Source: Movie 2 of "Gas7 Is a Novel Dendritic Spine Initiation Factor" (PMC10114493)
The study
The authors use rat hippocampal neurons, in organotypic slices and in primary culture, to ask whether proteins with membrane-binding BAR domains, such as the F-BAR protein Gas7, respond to neuronal activity and what they do in dendrites. Slices are activated with bicuculline.

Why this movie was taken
It follows Gas7 and actin together in one dendrite segment of a pyramidal neuron in a slice at 12 days in vitro, after 30 µM bicuculline. The neuron expresses GFP-Gas7 and Ruby-LifeAct, which labels F-actin. Two-photon stacks were taken every 3 min; the caption gives 10 time points (30 min), played at 8 frames per second. The file has more frames than that, so time points may be held or repeated. Upper left: GFP-Gas7, inverted (dark means more signal). Lower left: Ruby-LifeAct, inverted. Upper right: GFP-Gas7 in inverted Fire colours (pale yellow is low; purple to blue is high). Lower right: merge, GFP-Gas7 green, LifeAct red, overlap yellow. Arrows, where shown, were added by the authors. No scale is given for the movie.

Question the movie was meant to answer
How are Gas7 and F-actin distributed along the dendrite over time, and how does this relate to any changes in the dendrite's outline and protrusions?

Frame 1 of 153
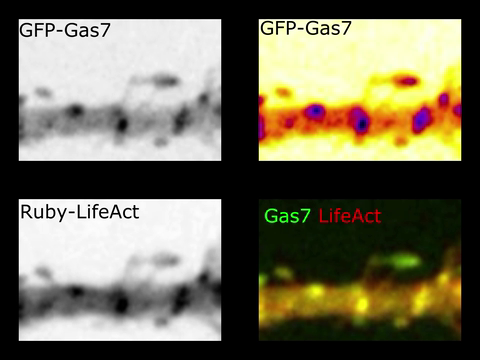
This is a stretch of pyramidal-cell dendrite, whose shaft carries spines, the actin-filled protrusions that receive most excitatory synapses. From other work, most spine F-actin turns over in under a minute and a stable pool over about 17 min (PMC4122166), so spines can change shape, and new filopodia or spines need the membrane to yield as actin pushes. Gas7 is an unusual F-BAR protein: its domain is among the flattest known, it assembles as sheets on fairly flat membrane without strongly bending it, and it binds N-WASP, which drives branched actin assembly (PMC6802115). Gas7 could therefore mark or prepare membrane sites where actin will push. Bicuculline blocks GABA-A receptors, removing inhibition and raising network activity; the movie asks how Gas7 and actin then reorganise.

At the start, Gas7 is already uneven: a moderate level fills the shaft, with several dense clusters, one at the upper edge and others deeper in the shaft. LifeAct peaks at the same sites, so F-actin is concentrated there too. Some may be spines pointing toward or away from the viewer, or simply thicker cytoplasm, since both signals rise together. A swollen head lies alongside the shaft, with about twice the Gas7 relative to LifeAct of the shaft, so Gas7 there does not simply track F-actin. A bent thin process links it to the mid-shaft region, and a much fainter stalk may run from it straight down to the shaft. Smaller spine-like heads flank the dendrite. One frame cannot say which clusters are stable or activity-induced.

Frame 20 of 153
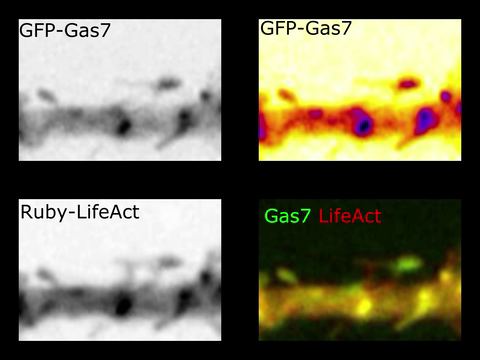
The dendrite remodels several sites within a single 3-min step, since the images are held unchanged until one abrupt switch. The upper-edge cluster loses most of its Gas7 excess over the shaft and its LifeAct peak fades too, so this assembly is short-lived, whereas the mid-shaft cluster keeps both. Turnover of branched actin could release Gas7, but a spine tilting out of view would also dim both signals.

On the lower side, a slender process containing Gas7 and F-actin now slants from the right-hand cluster, where a small separate head lay before. Actin polymerisation may have extended a filopodium there, or that spine may have reshaped. Gas7 was already dense at its base, which fits a role in preparing the site but does not prove one. A second, fainter thin process also projects from the lower side farther left.

Two stalks now rise toward the long protrusion. One, beside the mid-shaft cluster, is LifeAct-rich and has lost most of its Gas7; the other runs straight from the head to the shaft and is probably the head's own neck. The head stays Gas7-rich, again separating the two distributions. At the shaft's upper edge, near the persistent cluster, a faint patch is now relatively richer in Gas7.

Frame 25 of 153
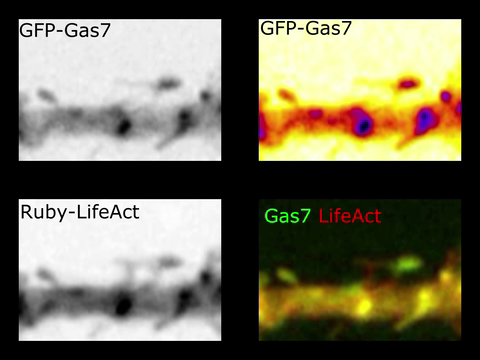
The dendrite shows no change here: Gas7 and LifeAct keep the same pattern in every cluster, spine head and process, because the movie is still holding the same 3-min time point. This sameness therefore says nothing about how stable the mid-shaft cluster or the new slanting process is; only the next stack can test that.

The held image does show how the two proteins divide up around the long protrusion. An F-actin stalk with little Gas7 rises from the shaft close to the mid-shaft cluster and meets a thin horizontal process from the head, while the head itself is rich in Gas7 and has its own short neck to the shaft, which becomes LifeAct-rich toward its base. The stalk may be a filopodium that touches or overlaps the head's process rather than the head's neck. The small Gas7-rich patch sits on the shaft membrane beside the stalk's base. Gas7 may favour the broader membrane of heads and shaft over thin stalks, though a stalk holds so little cytoplasm that weak GFP there could simply be hard to detect.

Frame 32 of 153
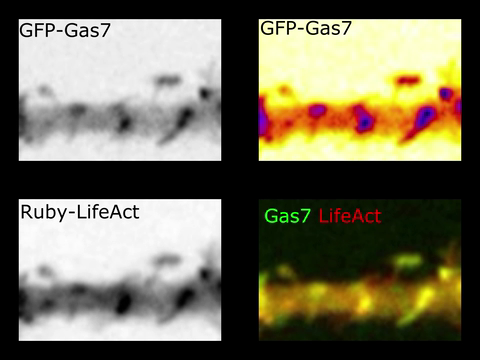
The dendrite has moved to a new time point, and Gas7 and F-actin now change partly independently. In the mid-shaft cluster the Gas7-dense area shrinks to about half while LifeAct still looks dense, though LifeAct is at the top of the display range there, so a modest actin change would be hidden. At the upper edge, Gas7 gathers again, probably at the site that had faded, with only a modest LifeAct rise; repeated recruitment or a spine tilting back into view would both fit.

The slanting process persists, so it was not a one-stack event. It gains Gas7 along its length and looks Gas7-rich relative to LifeAct, as if Gas7 spreads from the cluster along the process membrane.

The LifeAct-rich stalk beside the mid-shaft cluster has gone, leaving a low, Gas7-poor bulge on the shaft, probably a filopodium that retracted. The Gas7-rich head remains, elongated, on its own thin neck, which confirms that the lost stalk was a separate protrusion.

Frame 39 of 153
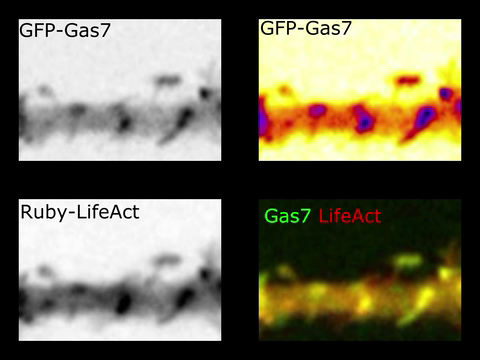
The dendrite shows no new remodelling: Gas7 and F-actin keep the same pattern in the shaft clusters, the slanting process and the spine heads, because the movie is still holding one 3-min time point. The persistence of the slanting process and the return of Gas7 at the upper edge therefore gain no further support here.

The held image does show that the mid-shaft site has two parts. Gas7 has a dense core over the F-actin cluster, and a weaker arm reaches from there to the upper shaft membrane, where Gas7 stands somewhat above the plain shaft but LifeAct does not. Gas7 there may be bound to membrane beside the actin assembly rather than to the filaments themselves, perhaps at the base of a protrusion. A projected stack could also place two structures at different depths side by side, so the arm need not be continuous with the core.

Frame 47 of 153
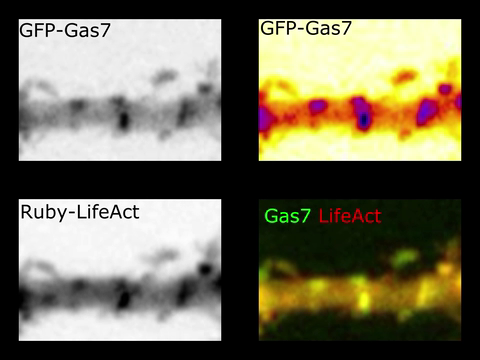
The dendrite has moved to another time point, and protrusions remodel while its main clusters hold their places. The slanting process has lost its continuous body, leaving a small, weakly labelled head below the shaft, and its base cluster loses both Gas7 and LifeAct. It has probably retracted or thinned to a neck too fine to resolve, so the Gas7 gained along it earlier did not stabilise it.

At the mid-shaft site, the Gas7-dense core enlarges again over the persistent F-actin. The arm at the upper membrane is now a distinct Gas7 patch: Gas7 there rises by about 30%, LifeAct by only about 10%, and the F-actin now sends a small lobe toward it. Gas7 rising first and more would fit membrane recruitment preceding actin assembly, but one site and 3-min sampling cannot establish order.

The long protrusion's head shortens and loses both proteins, while the right-hand spine head loses Gas7 but keeps strong LifeAct. On the left, a rounded head becomes an arched process reaching the shaft, by reshaping or tilting. The upper-edge Gas7 patch persists, so its return lasted beyond one stack.

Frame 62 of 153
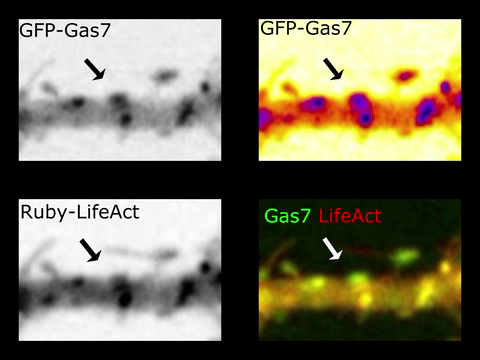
The dendrite has moved to a new time point, and Gas7 is building up on the upper shaft membrane at the mid-shaft site the authors now mark. The patch there is larger, denser and slightly bulging, and Gas7 has gained more than LifeAct. The F-actin core below loses some Gas7 but stays dense. Gas7 may be redistributing to the membrane or being recruited separately from cytoplasm. This strengthens the idea that membrane Gas7 is not simply following filaments, though no protrusion has emerged from the patch.

Gas7 also rises in the upper-edge and right-hand clusters and in the long protrusion's head, while the intervening shaft changes little, which suggests local recruitment.

That head now carries a long, thin extension, rich in LifeAct but with almost no Gas7, probably a filopodium. On the left, the arch gives way to a small Gas7-containing head beside a slender LifeAct process. Filopodial growth thus seems possible with little Gas7 along the shaft, though thin processes may hide weak GFP.

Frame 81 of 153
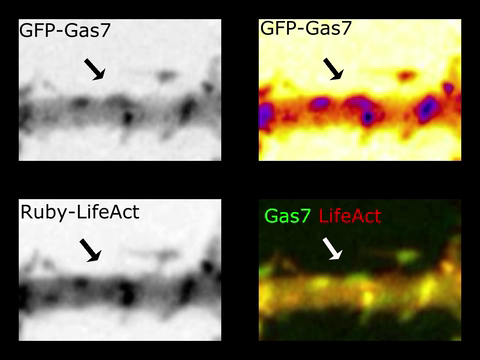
The upper-membrane Gas7 patch at the marked site weakens and flattens within one 3-min step instead of producing a protrusion. Its dense bulge becomes a weaker arc along the shaft membrane that curves down to the core, while Gas7 in the core stays dense. F-actin does the opposite just inside: LifeAct thins only in the shrinking outer bulge and grows denser beneath the membrane, so the core now extends as a second lobe toward the patch. Actin thus peaks here after Gas7, as if Gas7 had helped recruit its assembly, yet no outgrowth follows. Gas7 may be spreading along flattening membrane or detaching; a small spine tilting could look similar.

On the opposite side, two short processes now project more clearly. One lies under the core, where there was only a faint bump; the other is probably the slanting process re-extending from its remnant. Both contain Gas7 and LifeAct, so Gas7 can enter growing protrusions, though the upper patch shows that accumulation alone does not guarantee outgrowth.

The LifeAct-rich filopodium shortens and now carries a trace of Gas7, while its parent head shrinks. On the left, the small head loses Gas7 and the slender process shortens.

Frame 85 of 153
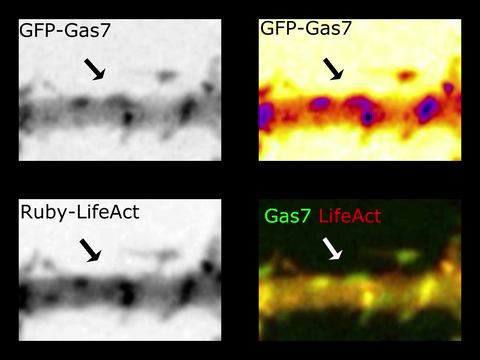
The dendrite shows no new remodelling, and Gas7 and F-actin keep the same pattern because the movie is still holding one 3-min time point. The two short lower processes and the weakened upper patch therefore remain single-stack observations.

The held image does show that Gas7 has not left the marked membrane. A moderate arc remains there and is still rich in Gas7 relative to LifeAct at the shaft surface, while dense F-actin lies just beneath it and runs on into the core. Membrane-bound Gas7 thus seems to cap an actin assembly here without the membrane being pushed out, although projection could overlay the two.

The two lower processes also look Gas7-rich relative to LifeAct, unlike the filopodium on the long protrusion's head, which is mostly LifeAct. Thin protrusions on this dendrite thus differ in Gas7 content, perhaps because they differ in membrane shape, age or width.

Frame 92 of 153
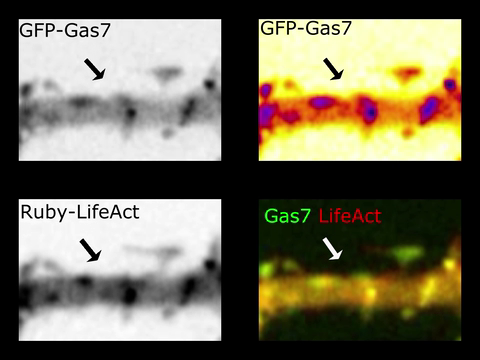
The dendrite has moved to a new time point, and Gas7 now rises in several spine-like heads while the marked membrane patch keeps shrinking. The Gas7 arc there shortens to a weak remnant above the core, leaving only a low bump on the shaft and no protrusion. The F-actin lobe that had reached up beneath the patch is lost at the same time, so the core returns to a rounder cluster in which Gas7 stays dense. The membrane pool of Gas7 and the actin lobe under it are therefore both more transient than the core.

Below the shaft, the slanting process becomes a small rounded head with no visible neck, as it did earlier. This site therefore probably alternates between process and head, although tilting could contribute. The process under the core persists but is blunter.

Gas7 increases in the right-hand spine head and in two heads on the left. The long protrusion's head broadens and stays Gas7-rich, while its filopodium keeps LifeAct but carries barely any Gas7. Gas7 thus seems to favour rounded heads over this thin actin process, with weak GFP detection still a caveat.

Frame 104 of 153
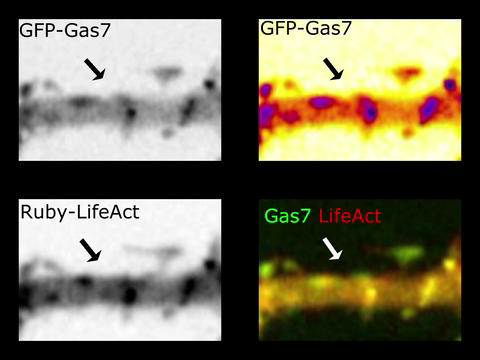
The dendrite shows no new remodelling: Gas7 and F-actin keep the same pattern in every cluster, head and process because the movie is still holding one 3-min time point. The rounded lower head and the shrunken membrane patch therefore remain single-stack observations, and the sameness says nothing about their stability.

The held image does show that Gas7 and F-actin match less closely at the shaft surface than in its interior. In the upper-edge cluster, Gas7 spreads along the membrane beyond a more compact LifeAct peak, and the remnant at the marked site is also Gas7-rich. In the mid-shaft core, by contrast, both proteins peak together. Gas7 in the core could be held by actin, but in another movie of this study Gas7 clusters remain in dendrites after latrunculin B has dissolved most F-actin clusters, so overlap need not mean that filaments hold it. The core could also be a spine pointing along the viewing axis, where membrane and actin would overlap in projection.

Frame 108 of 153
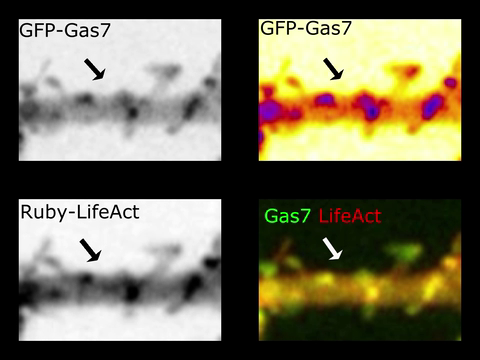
The dendrite has moved to a new time point, and Gas7 builds up again at the marked membrane. The remnant above the core becomes a broader, denser patch on a low bulge, and LifeAct rises modestly beneath it, while the core keeps both proteins. The membrane pool therefore probably cycles over a more persistent core, still without a clear protrusion.

At the upper edge, Gas7 contracts into a compact cluster that overlaps the LifeAct peak more closely, so the surface mismatch in my last note was transient.

Below the shaft, the rounded head becomes a slanting process again, containing Gas7 and F-actin; repeated extension or tilting could explain this alternation. The long protrusion's filopodium shortens into a blunter extension that now contains Gas7, and its neck, until now mostly a LifeAct line, thickens and gains Gas7 down to the shaft. On the left, a slender, LifeAct-rich process rises with little Gas7, while the right-hand spine head loses Gas7 but keeps F-actin, so spine actin can outlast a Gas7 peak.

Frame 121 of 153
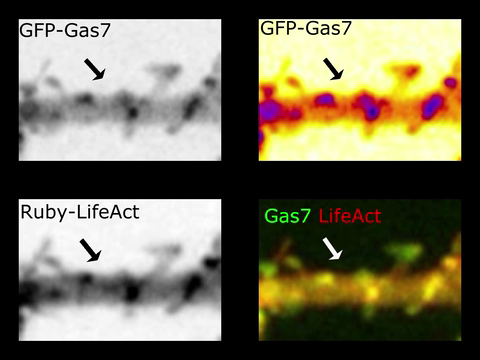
The dendrite shows no new remodelling: Gas7 and F-actin keep the same pattern in every cluster, head and process because the movie is still holding one 3-min time point. The renewed Gas7 patch at the marked membrane and the returned slanting process therefore remain single-stack observations.

The held image does show how the marked site is layered. Gas7 is rich relative to LifeAct at the outer surface of the low bulge, both proteins peak together in the core beneath, and the short, Gas7-rich process leaves the opposite side of the shaft close to that core. The core could be an actin-rich hub supporting membrane remodelling on both sides, but projection could also line up unrelated structures from different depths.

The long protrusion is graded too: its neck is relatively LifeAct-rich near the shaft, while its head is Gas7-rich, consistent with Gas7 favouring the head.

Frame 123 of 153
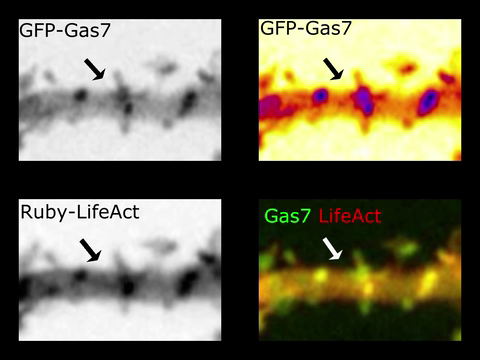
The dendrite now pushes out a thin protrusion at the marked site, directly from the membrane where Gas7 had rebuilt one time point earlier. The protrusion tapers from a broad base, reaches out by roughly two-thirds of the shaft's width and contains both Gas7 and LifeAct, while Gas7 becomes still denser at its base and joins the F-actin core. Actin probably polymerises outward from the core; Gas7 at the base may concentrate N-WASP, which it binds in other cells (PMC6802115), rather than bend the membrane itself. This is the best match so far between a Gas7 patch and later outgrowth, but the earlier, larger patch shrank without one, so Gas7 may prime a site without being sufficient. A LifeAct-rich, Gas7-poor stalk arose nearby before, and a tilting spine could also appear this way, though the neighbouring clusters keep their places across the shaft, so the whole dendrite has not rolled appreciably.

On the opposite side of the core, the short process sharpens and gains Gas7. The slanting process becomes a small Gas7-rich head again, continuing its alternation. Gas7 becomes denser in the upper-edge cluster, while the long protrusion's head shrinks and its neck fades.

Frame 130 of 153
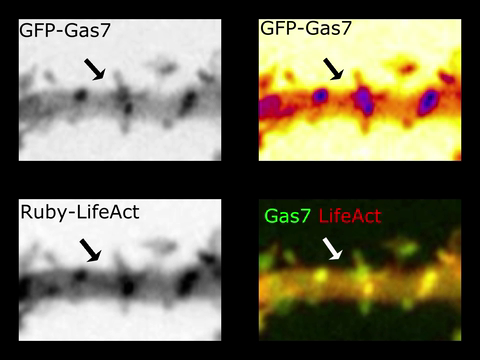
The dendrite shows no new remodelling: Gas7 and F-actin keep the same pattern because the movie is still holding one 3-min time point. The new protrusion at the marked site is therefore still a single-stack observation, and whether it lasts remains untested.

The held image does show how the two proteins divide along this protrusion. Its base on the shaft membrane is Gas7-rich, its thin middle is relatively richer in LifeAct, and its tip is again Gas7-rich, while the strongest F-actin sits deeper, in the core. Gas7 may favour the flared base, where membrane curves from shaft into protrusion, and a tip that could be starting to widen, with actin filaments supporting the stem between them. This resembles the long protrusion, with its LifeAct-rich neck and Gas7-rich head. Both signals are weak in so thin a structure, however, so small differences in their ratio should be read cautiously.

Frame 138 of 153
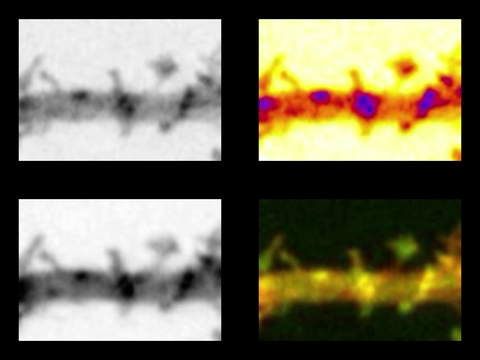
The new protrusion at the marked site survives into a second time point and fills with F-actin, so it is more than a one-stack event. It stands slightly taller, with a LifeAct-labelled stem about 20% denser and a small bent, widened tip. The F-actin core now reaches up to its base, where the Gas7 patch and core merge into one dense cluster. Actin has probably polymerised from this hub into the stem. Gas7 in the stem does not rise, so the Gas7-rich tip I noted was transient. A Gas7 patch, then outgrowth, then actin filling would fit Gas7 acting early, with its main pool staying at the base, but this is one site.

Gas7 thins in the upper-edge cluster, spreading along the membrane, and in the right-hand cluster, while the small lower head gains Gas7. On the left, two slender processes with both proteins become clearer, and the long protrusion's LifeAct-rich neck reappears below a broader, Gas7-rich head.

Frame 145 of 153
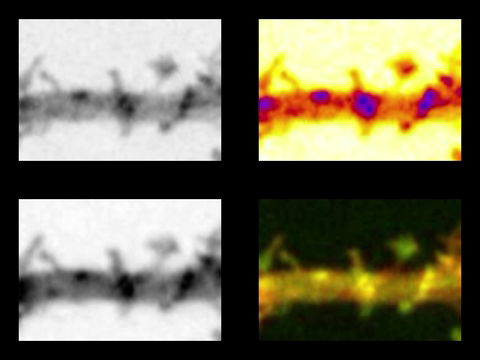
The dendrite shows no new remodelling: Gas7 and F-actin keep the same pattern because the movie is still holding one 3-min time point. By my count this is the tenth and last stack, so the new protrusion can be followed for only two stacks, and whether it would mature into a spine or retract stays open.

The held image does show that the protrusion is unlike the established heads. Its stem and small tip carry Gas7 and LifeAct in about the same proportion as the shaft, with the dense Gas7 confined to the base and core, whereas the long protrusion's head and the small lower head are Gas7-rich relative to LifeAct. Gas7 may enter a tip only as it widens into a head, or the two kinds of protrusion may simply differ.

The sequence at the marked site fits Gas7 preparing membrane for actin-driven outgrowth. With no stack before bicuculline here, the movie cannot show that activity triggered it.

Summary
Dendritic protrusions need actin to push and membrane to yield. Gas7 is a flat F-BAR protein that forms sheets on membrane and binds N-WASP in other cells (PMC6802115), so it could prepare sites for actin. This dendrite remodelled while its main Gas7/F-actin clusters largely held their places. Times assume ten 3-min stacks, counted from the first.

At the mid-shaft site, an F-actin core persisted throughout. Above it, a Gas7-rich membrane patch became distinct at about 9 min and peaked at about 12 min. F-actin beneath it peaked one stack later, at 15 min, as the patch flattened; both had shrunk by 18 min without outgrowth. Gas7 rebuilt at 21 min. At 24 min a thin protrusion containing both proteins emerged there, and by 27 min LifeAct had filled its stem while dense Gas7 stayed at its base and core.

Elsewhere, a process below the shaft alternated with a small rounded head, a LifeAct-rich stalk beside the core retracted, and a LifeAct-rich filopodium grew from a Gas7-rich head and shortened. Gas7 probably helps prepare membrane that actin then pushes outward, but other sites remodelled without an obvious Gas7 build-up.

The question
Partly answered. Gas7 and F-actin share persistent shaft clusters but separate elsewhere: Gas7 is relatively enriched at the marked shaft membrane and in some heads, LifeAct in some thin processes (frames 1, 62, 85). At the marked site, Gas7 accumulated before a protrusion appeared (frames 47, 62, 108, 121), then remained at its base (frames 123–145). The order fits Gas7 preparing the site. However, the largest patch shrank without outgrowth even after actin had gathered under it, and only one marked site was followed. The shaft did not roll appreciably, but tilting of single protrusions or depth overlap could mimic some changes, and LifeAct in the core is at the display limit, hiding small changes there. Without a pre-bicuculline stack or Gas7 manipulation, neither activity dependence nor causation is shown here. In another movie of the study, Gas7 clusters in one dendrite are more extensive after bicuculline than before, which supports activity dependence of clustering but not of this outgrowth.

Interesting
1. The membrane Gas7 patch rose, shrank and rose again before outgrowth, and in the first cycle actin peaked after Gas7. Repeated recruitment may prime a site until actin pushes successfully. Moderately sure of the fluctuation, unsure of its role. Test: image many sites every few seconds, with a membrane marker and Gas7 knockdown.

2. The lower process repeatedly switched with a rounded head near one persistent cluster. The cluster may be a hub for repeated outgrowth, or one spine may be tilting. Low confidence. Test: faster, finer z-stacks with a volume marker, plus Arp2/3 or formin inhibition.

3. Gas7 was relatively high in the long protrusion's head but low in its LifeAct-rich filopodium. Gas7 may prefer wider, flatter membrane, in line with its sheet-like assembly, and may not need filaments to stay: in another movie of the study Gas7 clusters remain after latrunculin B. Fairly sure of the difference, less of the cause, since thin processes hold little GFP. Test: compare Gas7 with a cytosolic marker, and with an F-BAR mutant that cannot bind membrane.

